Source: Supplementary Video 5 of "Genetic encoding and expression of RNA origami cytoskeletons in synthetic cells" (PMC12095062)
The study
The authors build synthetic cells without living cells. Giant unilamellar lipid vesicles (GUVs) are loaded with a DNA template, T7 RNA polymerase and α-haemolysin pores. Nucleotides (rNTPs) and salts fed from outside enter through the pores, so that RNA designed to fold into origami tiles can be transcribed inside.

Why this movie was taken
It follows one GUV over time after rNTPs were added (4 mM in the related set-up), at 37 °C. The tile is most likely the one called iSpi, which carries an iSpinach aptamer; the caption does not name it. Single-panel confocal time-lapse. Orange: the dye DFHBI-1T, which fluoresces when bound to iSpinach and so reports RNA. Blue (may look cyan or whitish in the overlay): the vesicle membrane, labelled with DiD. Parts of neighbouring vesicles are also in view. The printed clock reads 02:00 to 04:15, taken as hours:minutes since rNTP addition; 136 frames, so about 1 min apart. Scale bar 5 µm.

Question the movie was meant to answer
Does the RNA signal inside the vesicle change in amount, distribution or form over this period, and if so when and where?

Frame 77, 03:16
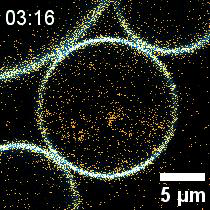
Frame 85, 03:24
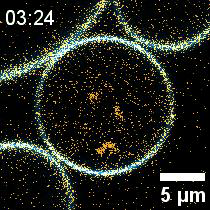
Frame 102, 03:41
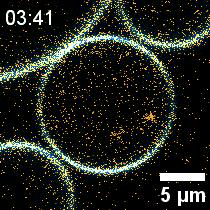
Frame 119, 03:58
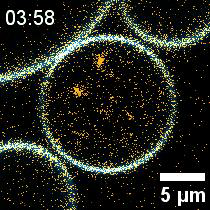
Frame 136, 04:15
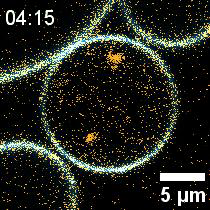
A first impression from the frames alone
Large RNA bodies are rods, arcs and lobed chains that do not round up, so they behave as solids or gels and may be bundles of tile filaments. Seen: a bent arc at 03:24, a thin curve at 03:32, a bent bright body at 03:40, a straight rod about 2.7 µm long and under 1 µm wide at 03:44, and a lobed body about 3.7 µm long at 04:11. Known: liquid condensates of this size usually relax to spheres, while linked tiles or filament bundles keep extended shapes. Inference: these may be early stages of the branched nanotube networks seen in the study's later movies. A rod may also be a sheet seen edge-on, and motion during the scan can distort outlines. Irregular misfolded aggregates remain possible.

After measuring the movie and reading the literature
RNA bodies in one vesicle are not round
In one artificial cell, newly made RNA gathers into elongated, bent and lobed bodies rather than round drops, which fits the RNA-nanotube networks the authors already report, although this movie cannot tell tube clusters from touching or slow drops and does not show that the bodies are solid.

What cannot be decided comes first. No loop-mutated tile was filmed at this resolution, nothing was bleached, and no body can be followed between frames a minute apart. Whether these RNA bodies are solid, gel or slow liquid is therefore untested, and everything below concerns one vesicle.

The shapes themselves are real. Shuffling the orange pixels yields no body in 136 frames, whereas the movie has them in 15 of 30 frames at the start and 55 of 59 after 03:17, with the largest growing from 1.65 to 5.25 µm². Of 47 large late bodies, 43 are less round than discs sampled with the same sparse photons, and other thresholds agree. The 03:44 rod measures 2.5 by 0.8 µm and matches a simulated rod. The 03:32 curve has only 39 hits. Elongation shows no trend and was present earlier; only size grows.

The count also limits the claim. Two touching discs reach ratios up to about 2.8, and only 5 of 47 bodies exceed this. Half, 24 of 47, do not exceed a moderate scan drift, although elongated bodies show no dominant axis. Published co-transcribed RNA condensates relax at 127-152 s per µm, so a 2.7 µm viscous body would need some six minutes to round. 'Does not round up' is thus an inference.

Support for a connected network comes from elsewhere. In Video 6, at 6 h, a branched body stays 10-12 µm long in 20 of 22 frames. Video 7 shows rods and branches, but its outline changes strongly, so it does not show a kept shape. Videos 1, 3 and 4 are too coarse to serve as controls.

The source paper already gives the main reading. The caption calls this video formation of RNA origami nanotubes; Fig. 5a shows an irregular patch becoming a branched star; Fig. 3c shows bulk networks; Fig. S23 explains the fluctuating area by movement through the focal plane; Fig. S27 shows irregular bodies in ten aptamer-free vesicles. 'Bundles' goes too far, since the authors saw none for iSpi by AFM.

I put nanotube clusters at about 75%, viscous or touching drops 10%, misfolded aggregate 10%, smearing 5%. What remains new is a shape measurement and a low-probability idea of a compact stage before branching. Fast volumetric imaging, bleaching with covalently labelled RNA and a loop-mutated tile would decide.

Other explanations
1) Viscous RNA liquid or touching drops caught before rounding, about 10%. For: 42/47 bodies are within or below the touching-disc range (ratio up to 2.76); published RNA nanostar condensates have inverse capillary velocity 127-152 s/µm, so by inference a 2.7 µm body needs about 6 min to round. Against: 5/47 are beyond that range; no fall in elongation over 2 h; branched shapes at 6 h; those nanostars form single spheres in droplets.
2) Irregular misfolded RNA or mixed RNA-DNA-protein aggregate, about 10%. For: composition untested; the chunky bodies of Fig. S27 have no visible filaments in some vesicles. Against: iSpinach dye signal; tubes by AFM.
3) Round bodies smeared by the scan or doubled by frame averaging, about 5%. For: 24/47 are within 0.4 px-per-line drift; averaging settings not found. Against: 23/47 exceed it, ratio 2.4 needs about 1 px per line; orientations of elongated bodies 12/8/18 in 30° bins show no dominant scan axis.
4) Photon noise, under 1%: 0 bodies in 136 shuffled frames.

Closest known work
Nearest: PMC12095062 (source, opened): same system and same reading (nanotubes, branched networks); left over is only the shape measurement in Video 5 and the caution that it does not prove a solid. PMC11567899 (opened, passages): co-transcribed RNA nanostars; A and B round and coalescing, C a gel-like percolating network in bulk, all spheres in droplets; different tiles and compartment. PMC9134502 (opened, passages): DNA nanotubes in GUVs bundled by crowders; DNA, not transcribed inside. PMC11289419, PMC12423304, PMC11191694 (openings in search results only): kissing-loop RNA condensates.

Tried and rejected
Shuffled-hit null; disc null with and without drift; touching-disc and rod templates and their count; threshold sensitivity. Trend of elongation with time: none. Clustering in Videos 1, 3, 4: variance ratios 1.46, 1.15-1.22, 1.48-1.49, while Video 5 subsampled to 0.56 µm gives 1.05-1.41, so not usable as presence or absence. Repeated frames: none. Frame correlation in Videos 6-7 discarded because the membrane may contribute.

